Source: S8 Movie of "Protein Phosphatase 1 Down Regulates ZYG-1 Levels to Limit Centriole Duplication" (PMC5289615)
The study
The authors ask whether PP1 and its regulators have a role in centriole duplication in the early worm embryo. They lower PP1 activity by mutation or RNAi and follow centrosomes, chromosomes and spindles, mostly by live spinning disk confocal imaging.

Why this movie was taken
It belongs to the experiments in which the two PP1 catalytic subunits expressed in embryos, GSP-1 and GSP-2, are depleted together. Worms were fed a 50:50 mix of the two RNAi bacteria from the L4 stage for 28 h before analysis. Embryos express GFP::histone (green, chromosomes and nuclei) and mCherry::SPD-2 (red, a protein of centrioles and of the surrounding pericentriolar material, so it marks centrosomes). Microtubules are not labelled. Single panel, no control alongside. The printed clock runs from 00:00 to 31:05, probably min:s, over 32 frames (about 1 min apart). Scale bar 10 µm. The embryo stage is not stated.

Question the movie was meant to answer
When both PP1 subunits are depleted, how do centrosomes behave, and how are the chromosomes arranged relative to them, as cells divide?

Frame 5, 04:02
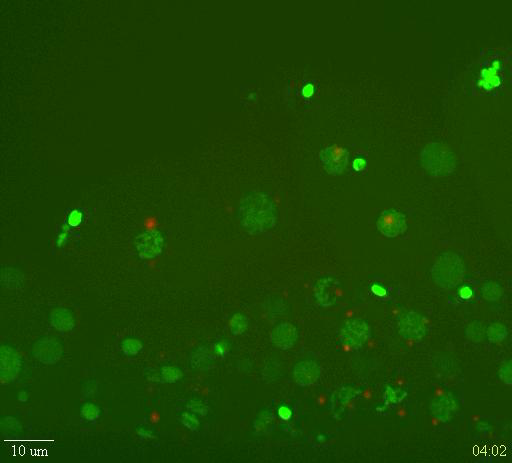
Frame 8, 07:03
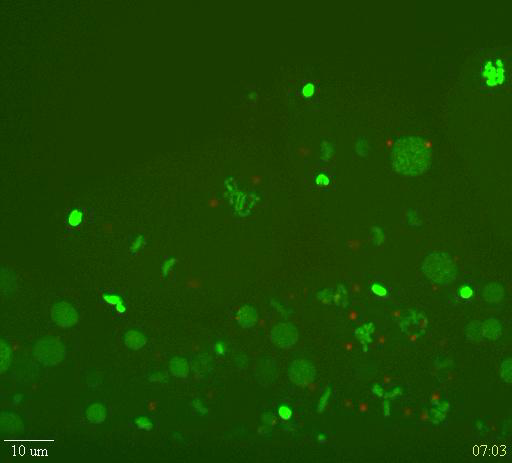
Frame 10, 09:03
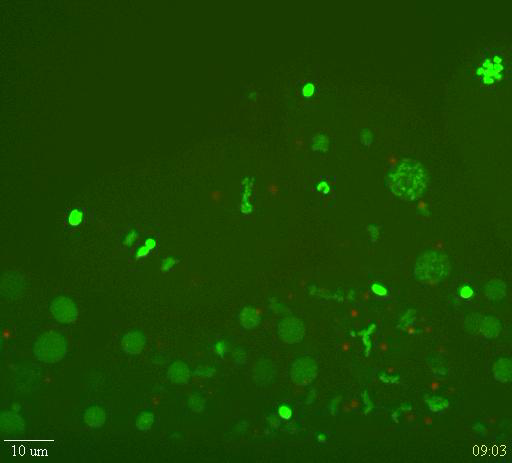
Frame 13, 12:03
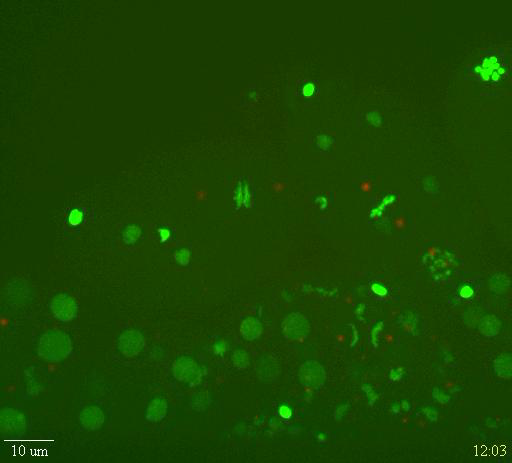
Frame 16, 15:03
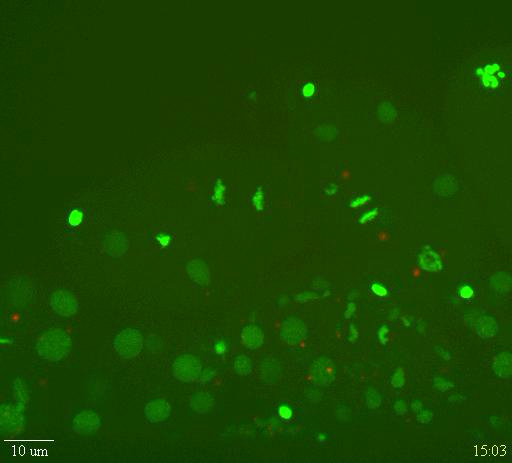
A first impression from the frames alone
The lag between sister lineages looks exaggerated: AB to P1 about 6 min, ABa/ABp to EMS about 9 min. Frames: AB is a plate at 05:02 and split at 06:03, while P1 splits only at 12:03. In the four-cell embryo both AB daughters split by 06:03, the next cell at 15:03 and the last at about 17:03-18:03. Established: the wild-type AB-P1 lag is only about 2 min near room temperature. AB anaphase to AB-daughter anaphase here is about 23 min, so the whole cycle may also be slow, but general slowing would have to be about threefold to explain the lag. Inference: PP1 loss may delay mitotic entry more in the P lineage, for example through the replication checkpoint or PLK-1/CDC-25 activation. Both young embryos show it. The background (centriole number) does not predict it.

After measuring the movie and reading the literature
Slow embryos show a long second-cell delay
In three of three worm embryos depleted of the phosphatase PP1, the rear cell of the two-cell embryo divided 4 to 7 minutes after the front cell instead of the usual 2 or so, but these embryos are slow throughout and the available controls cannot show that the delay is more than general slowing.

The decisive test, nuclear-breakdown timing in control and PP1-depleted embryos of one strain at one temperature, cannot be run with these movies. The nearest substitute, lag as a fraction of cycle length, does not separate PP1-depleted from wild type in any of three embryos once frame error is counted.

What is seen is clear. In wild type the front cell, AB, divides about 2 min before the rear cell, P1. In the S8 two-cell embryo AB splits at 06:03 and P1 at 12:03. The P1 nucleus collapses between frames 7 and 8, while AB is collapsing in the first frames, so P1 enters mitosis late; its metaphase is not the cause. The lag is 7 min in S4 and 4 min in S5, so 3 of 3 embryos exceed 2 min. In the S8 four-cell embryo, EMS splits 9 min after the AB daughters.

These embryos are slow. In S8, AB to AB-daughter anaphase takes 22-24 min. Wild-type S1 has no clock, but its lag is 1-3 frames of a 10-12 frame cycle, a ratio of 0.08-0.30; S8 gives 0.21-0.32. The midpoint predicts about 4 min, which is what S5 shows. S8 and S4 have higher midpoints, but their ranges overlap wild type. The sds-22 embryo, also low in PP1 function, shows only 3 min at anaphase and about 4 min at collapse.

The four-cell lag adds little. It inherits the earlier P1 delay, and wild-type EMS also trails by at least 3 frames. P2 follows EMS by only 2-3 min in S8 and S4, which speaks against a delay that grows along the germ line and against replication stress, which delays P2 most.

Late P1 with slow cycles is the known picture when DNA replication is disturbed. That makes a checkpoint cause reasonable, but nothing here tests it, nor PLK-1 or CDC-25.

The source paper does not report division timing in these embryos. Fig 3A and Fig 5C-E show phospho-H3, knockdown and extra centrosomes; the only timing remark is a speculated mitotic delay in sds-22. My title-and-abstract searches found no report of PP1 and AB-P1 lag.

Verdict: the timings are real, general slowing is the leading explanation, and a PP1-specific delay of P1 entry remains possible but unproven.

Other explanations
1. Extra, PP1-dependent delay of P1 entry on top of slowing: about 25 percent. For: midpoints in 2 of 3 embryos. Against: S5, overlapping ranges, and an EMS-P2 gap of only 2-3 min in the 2 embryos where it could be read (S8, S4).

2. Replication checkpoint (ATL-1/CHK-1) as the cause of rival 1: possible, untested. Known to delay P1 more. Against: stress delays P2 most, not visible here.

3. Altered PLK-1/CDC-25 asymmetry: possible, untested.

4. Altered polarity or cell size: PP1 acts on PAR-2; reduced asymmetry would shorten the lag. Sizes not measured. About 5 percent.

5. Longer P1 metaphase: rejected in S8, S4 and S5, as the lag is present at NEBD.

6. Clock or frame artefact: rejected for S8; S4 has one 4 min gap, after the AB-P1 events.

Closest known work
PMC2660272 (opened, passages), the nearest: slow cycles in clk-2, and states that depleting replication factors slows cycles with P1 particularly delayed through ATL-1/CHK-1. Same: slow cycles and late P1. Differs: not PP1, and cause tested there. What is left as new: only the possibility that PP1 depletion gives the same picture.

PMC5058509 (opened, passages): replication stress delays P1 more than AB and P2 most at four cells; our EMS-P2 gap is not visibly enlarged.

PMC7859328 (opened, passages): wild-type lag roughly 2 min, with CHK-1 and PLK-1 causes.

PMC7972452 (opened, passages): AB-P1 asynchrony falls when sizes are equalized.

PMC12714725 (opened, passages): SDS-22 and GSP-1/-2 in polarity; no AB-P1 lag in the passages returned.

PMC4501849 (opened, word search): a division-timing screen; no hit for gsp-1 or gsp-2. PMC4309120 (opened, passages): wild-type timing and volume.

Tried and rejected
My first draft said S8 and S4 exceed scaling; bounding the frame error shows overlap with wild type, so that claim is withdrawn. It also used S1 frame 28, which duplicates frame 27.

First reader's threefold slowing: not required; the predicted lag at 23 min is already about 4 min.

Four-cell lag as an independent effect: rejected, since ABx-EMS inherits the AB-P1 lag and wild-type EMS trails too.

Growing P-lineage effect: not seen (EMS-P2 2-3 min in S8 and S4).

Tracking failed for EMS after frame 12 and ABa in S8, EMS/P2 in S4, EMS in S5, AB and EMS in S1; those were read by eye.

Needed and not possible here: same-strain, same-temperature control; single RNAis; chk-1 or atl-1 co-depletion.

